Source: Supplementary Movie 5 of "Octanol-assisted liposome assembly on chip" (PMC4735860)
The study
The authors use a microfluidic chip to make cell-sized lipid vesicles. A water-based inner solution is surrounded by 1-octanol carrying lipids and pinched off by outer water-based streams, giving double-emulsion droplets. They test what kind of membrane results. No living cells are filmed.

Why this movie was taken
It is part of the test of whether the vesicle boundary is a single lipid bilayer. The inner solution contains α-haemolysin (2 µM), a protein whose monomers can assemble into 1.5 nm pores across a single bilayer, and the small dye Alexa Fluor 350 (0.5 mM). The lipid is DOPC with 0.1% fluorescent Liss Rhod PE. A separate movie shows vesicles without α-haemolysin. Epifluorescence; the panels are not labelled, but the left appears to be Alexa Fluor 350 (inner solution) and the middle the fluorescent lipid; the right strip holds clock and scale bar. A bright body attached to the side of a vesicle is a pocket of 1-octanol with excess lipid. Ten frames, clock 0.0 to 4.5 min. Scale bar 10 µm.

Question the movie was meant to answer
Does the dye signal inside the vesicle change over time when α-haemolysin is present, and what does the lipid channel show meanwhile?

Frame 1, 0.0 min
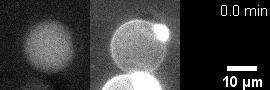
The vesicle is a cell-sized container, about 18 µm across, holding Alexa Fluor 350 and α-haemolysin behind a DOPC boundary. As these droplets mature, 1-octanol drains from between the two lipid layers and gathers in a side pocket, ideally leaving a single bilayer. The protein tests whether that has happened. From other work, its monomers bind membrane and assemble into heptamers whose β-barrel stem is just long enough to cross one bilayer; a boundary still thickened by octanol or extra bilayers should not be spanned. The dye is small enough to pass a 1.5 nm pore, so it should diffuse out down its gradient if pores form, while the lipid stays in place.

At clock zero the vesicle still holds its dye: Alexa fluorescence fills the lumen fairly evenly and stands well above the surroundings. Liss Rhod PE traces a thin, closed rim, with the bright octanol pocket still attached, so most of the oil has probably already withdrawn from the rest of the boundary. The lipid haze across the interior is likely out-of-focus membrane. A neighbour with a larger pocket touches it below; its dye looks weaker, but it is only partly in view. One frame cannot show whether pores already exist, and light microscopy cannot count bilayers.

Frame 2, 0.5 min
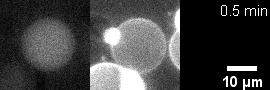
The vesicle has lost about 14% of its Alexa signal above the bath, evenly across the lumen, but little of this can yet be credited to α-haemolysin. A vesicle without the protein, filmed in the same format, dims by about 10% in its first half-minute, presumably by photobleaching. Even dimming is also what slow escape through pores would give, because a small dye mixes across an 18 µm lumen within about a second, far faster than it leaks. By my rough estimate, several hundred to a thousand open pores would empty this volume over minutes, a small fraction of what 2 µM monomer could build. A few pores may be open, but leakage is not yet shown.

The boundary has not ruptured, since the Liss Rhod PE rim remains closed and the vesicle keeps its diameter. The octanol pocket has moved about a third of a turn and still touches the rim; the vesicle has probably rolled in the fluid, as its neighbours have shifted too. The pocket has not visibly detached, so residual oil may remain.

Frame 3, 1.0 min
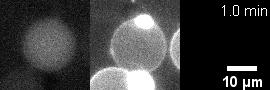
The vesicle dims further, to about 79% of its starting Alexa signal, but most of this could still be bleaching. A vesicle without α-haemolysin has fallen to about 84% by the same time, so any pore-mediated loss so far is only a small excess, from one vesicle each. The step is also smaller than the previous one, and loss in the vesicle without the protein is slowing in the same way. The Liss Rhod PE haze has faded far less than Alexa, which argues against a focus change but says nothing about Alexa's own photostability. No bright halo would be expected outside in either case, because escaping dye would dilute quickly into the larger bath.

The vesicle has not burst or shrunk: the rim stays closed at about 18.7 µm, so any solute leaving would pass through a mechanically intact membrane. The octanol pocket has moved about a quarter turn round the rim and overlaps the outline more, probably because the vesicle rolled and tilted rather than because octanol re-entered the membrane. A small lipid-rich spot on the rim may be residual oil or an adhering particle.

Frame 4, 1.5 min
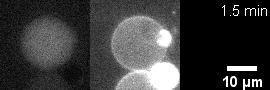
The vesicle has almost paused in its dye loss: Alexa falls only about 4% in this half-minute, the smallest step so far, to about 75% of its start. A vesicle without α-haemolysin stands near 79% at the same time and dims at a similar rate, so this interval gives no clear sign of pores. There is also no abrupt emptying of the kind a rupture would cause, and the Liss Rhod PE rim stays closed at about 18.8 µm. Few conducting pores, or a boundary still too oily to span in most places, would both look like this.

The neighbour's large octanol pocket makes another route of loss less likely: it appears as a dark patch in the Alexa channel, darker than the bath, so the water-soluble dye does not seem to collect in the oil. The vesicle's own pocket shows no dye build-up either, which argues against the lumen dimming because dye drained into octanol.

That pocket has moved rather less than another quarter turn but remains attached, while the neighbours have shifted too. Rolling in residual flow remains the simplest explanation.

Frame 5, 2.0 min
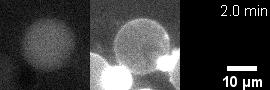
The vesicle now loses dye faster, the first behaviour that bleaching does not readily explain. Its Alexa signal drops by about an eighth in this half-minute, roughly three times the previous step, to about 66% of the start, still even across the lumen. A vesicle without α-haemolysin loses only about 4% here and is levelling off near 76%. Bleaching under steady light should slow, not quicken, so pores have probably begun to carry most of the loss; more heptamers assembling, or octanol thinning further, could open them, but neither is seen.

Its neighbours have moved around it: a large octanol pocket now presses against its lower left, with another vesicle beyond. The vesicle keeps its round outline and diameter, with no sudden emptying. The bright body at its lower right is probably its own pocket, rolled further round, although crowding makes ownership uncertain. Small lipid-rich spots on the nearby rim could be residual octanol or adhering lipid.

The neighbour on the left is much weaker in Alexa despite strong lipid fluorescence. That could reflect faster leakage, but different loading, focus or earlier exposure could also explain it. The large pocket again coincides with a dark Alexa patch, supporting the view that octanol excludes the dye.

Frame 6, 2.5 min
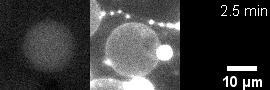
The vesicle loses dye faster still: its Alexa signal falls by about a fifth in this half-minute to just over half of its start, evenly across the lumen. A vesicle without α-haemolysin barely changes over the same interval and stays near 75%, so bleaching of that kind can account for little of this step. With the Liss Rhod PE rim closed and the diameter unchanged at about 18.6 µm, escape through α-haemolysin pores in an intact boundary is now the best reading, and the rising fractional rate suggests that more of them are conducting.

The right-hand neighbour has moved away, but a round, roughly 5 µm octanol body stays against the vesicle's side. That supports it being the vesicle's own pocket, whose ownership was uncertain earlier. Its nearly complete spherical outline suggests oil gathered into a compact drop with a narrow contact, as surface tension would favour, but it has not separated.

A chain of lipid-rich beads now lies just above the vesicle, with no matching Alexa signal. It is probably lipid or octanol debris, perhaps a stretched thread that broke into beads; its formation was not seen, so it may simply have drifted in.

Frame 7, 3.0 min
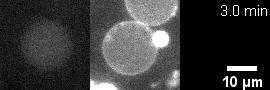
The vesicle keeps losing dye at an undiminished pace: the drop in Alexa signal is almost as large as in the previous half-minute although less dye remains, leaving about 42% of the start. A fixed set of pores would let less out each interval as the gradient falls, so the conducting area has probably not stopped growing. A vesicle without α-haemolysin stays near 73% at this time. The Liss Rhod PE rim is as crisp as before and closed, at about 18.5 µm, so neither rupture nor loss of focus explains the dimming.

A neighbour now touches the vesicle from above. Its lipid signal is strong, yet its lumen is only slightly brighter than the bath in Alexa. It may have emptied earlier through more pores, as chance differences in pore number or residual octanol would allow, but poor loading or prior bleaching could look the same.

The octanol pocket keeps its size and has moved only slightly round the rim, still attached. The bead chain is gone from view; bright spots at the new contact may be beads trapped there, or residual octanol.

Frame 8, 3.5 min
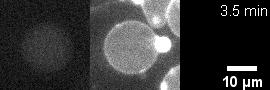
The vesicle has now lost most of its dye, but not all: its Alexa signal is about 30% of the start and still clearly above the bath. A vesicle without α-haemolysin keeps about 73% at this time. The loss so far also has a telling shape, because since 2.0 min the signal has fallen by similar amounts each half-minute; steady bleaching, or escape through a fixed number of pores, would have slowed. Pores that keep adding up, perhaps as more heptamers insert, would give this.

The Liss Rhod PE rim remains closed, but the vesicle measures about 18.1 µm against 18.7 µm earlier, with an equally sharp rim. That small difference could mean water leaving with small solutes, and it would concentrate the dye rather than dim it.

The upper neighbour has shifted, and the bright spots at the contact are no longer seen there on this vesicle's rim, so they may have been adhering or trapped beads. The neighbours near it also show little Alexa above the bath.

The octanol pocket has moved slightly round the rim without obvious shrinkage. Lipid signal flares where it joins the vesicle, suggesting a meniscus still linking oil and membrane, so the pocket has not pinched off.

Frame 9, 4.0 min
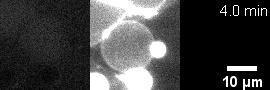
The vesicle empties fastest now: more than half of the remaining Alexa signal goes in this half-minute, leaving about 14% of the start, dim but still visible in the lumen. With a fixed set of pores the loss should taper as the gradient runs down; instead this is the largest drop yet, so permeability has probably risen again. The Liss Rhod PE outline remains round at about 18.1 µm, so this is not collapse. A vesicle without α-haemolysin still holds about 72%, so bleaching adds little. The two darkest Alexa areas coincide with large octanol bodies below, so the bath itself carries some signal, probably dilute dye or background.

The vesicle is now crowded by a neighbour at its upper left and a large octanol body below. That neighbour's lumen is slightly brighter in Alexa than the tracked vesicle's, so vesicles are not all emptying in step. Bright lipid-rich material lines the upper contact and partly masks the rim, but the two compartments stay separate, with no sign of fusion. About 70% of the signal had gone before this crowding, so contact did not cause most of the loss, though it could have hastened this step.

The vesicle's own pocket keeps its size and still touches the rim. The lipid flare at its junction is less evident, perhaps a narrower neck or just a changed tilt.

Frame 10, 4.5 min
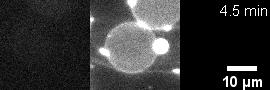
The vesicle has all but emptied: its Alexa signal is only about 6% of the start, a trace above the bath, yet Liss Rhod PE still traces a closed, round boundary. A vesicle without α-haemolysin still holds about 70%. The container has therefore outlasted its dye, and loss that quickened after about 1.5 min while the membrane stayed closed fits α-haemolysin pores made from inside. The boundary is thus thin enough to span, a single bilayer, in at least some places; it need not be free of octanol everywhere. Bleaching probably accounts for part of the early loss but not for the near-complete emptying, although this rests on one vesicle with and one without the protein, and matched exposure is not stated.

The vesicle is now about 17.5 µm across, against 18.7 µm in the first two minutes, roughly a fifth less volume, while its rim is no blurrier. Small solutes leaving through pores with water following could do this, though focus or flattening cannot be excluded.

The large octanol bodies have gone, but a neighbour with faint Alexa now presses from above, with lipid-rich bodies along the contact. Another such body on the left rim is probably stuck material, since the vesicle's own octanol pocket is still attached opposite at unchanged size. That pocket never visibly separated, so dye loss did not require its release. In other work, vesicles keeping an oil cap also leaked dye with α-haemolysin and not without it (PMC10068607).

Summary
The vesicle is a DOPC-bounded compartment loaded with Alexa Fluor 350 and α-haemolysin. From other work, α-haemolysin monomers assemble into heptameric pores that cross a single bilayer, but should not span a boundary thickened by octanol. Such pores would let the small dye diffuse out while the lipid stays.

At 0.0 min the lumen was evenly filled with dye inside a closed Liss Rhod PE rim. The dye signal above the bath then fell in two phases. It dropped to about 79% by 1.0 min and nearly paused at about 75% by 1.5 min, much like a vesicle without the protein. From then on it quickened: about 66% at 2.0 min, 53% at 2.5 min, 30% at 3.5 min, 14% at 4.0 min and 6% at 4.5 min. The largest drop came between 3.5 and 4.0 min. Fading stayed even because dye mixes within the lumen much faster than it leaves.

The vesicle stayed round and closed, without rupture or visible fusion, despite rolling and contact with neighbours. Its diameter held near 18.7 µm until about 2.5 min and then fell to about 17.5 µm. Its 5 µm octanol pocket never visibly detached, so full separation of the oil was not needed for dye loss.

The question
Yes, the dye signal falls, almost to bath level by 4.5 min. Meanwhile the lipid channel keeps a rounded boundary and a bright pocket, with neighbours masking parts of the rim at times. The container therefore outlasts its dye, which fits α-haemolysin pores through a membrane that is a single bilayer in at least some places.

The companion movie without α-haemolysin makes the comparison this movie cannot make alone. There the dye loses about a fifth of its signal in 1.5 min, then levels off near 70%, with the vesicle unchanged in size. That early loss is presumably bleaching, and it could explain most of the first 1.5 min here. It does not explain the later, quickening loss. The case for the protein is therefore strong but not complete: pores are not seen, each movie follows one vesicle, matched exposure is not stated, and the vesicle without protein starts brighter and shows no pocket. Calcein also leaked from other microfluidic vesicles with added α-haemolysin, while vesicles without it stayed filled (PMC9814093).

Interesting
The dye leaves faster per molecule remaining as time goes on, whereas bleaching or a fixed set of pores would give a slowing decay. This trend is clear; its cause is not. More heptamers may keep inserting, or draining octanol may expose more bilayer. Varying the α-haemolysin concentration, or adding dye outside at set ages, would separate these.

The vesicle shrinks by about 6% in diameter, nearly a fifth of its volume, mostly after 2.5 min as the dye leaves fast. The rim stays equally sharp and the vesicle without protein does not shrink, so I have moderate confidence. Small solutes escaping with water following would do this, and shrinkage would concentrate retained dye, so it cannot explain the dimming. Confocal volumes at varied external osmolarity, with and without α-haemolysin, would test it.

Neighbouring vesicles differ in dye: the lower one is already dimmer at 0.0 min, those above show little at 3.5 min, and one at the upper left outshines the tracked vesicle at 4.0 min. Pore number, residual octanol, loading or light history could differ. Tracking many vesicles from formation, with a co-encapsulated dextran too large for the pore, would separate leakage from poor loading.

The octanol pocket overlaps the outline at 1.0 and 1.5 min but sits outside it, nearly spherical, from 2.5 min. Oil may be dewetting further as dye loss quickens, or the vesicle may have rolled into side view; I have low confidence in either. Confocal stacks could measure the contact angle while dye is tracked.

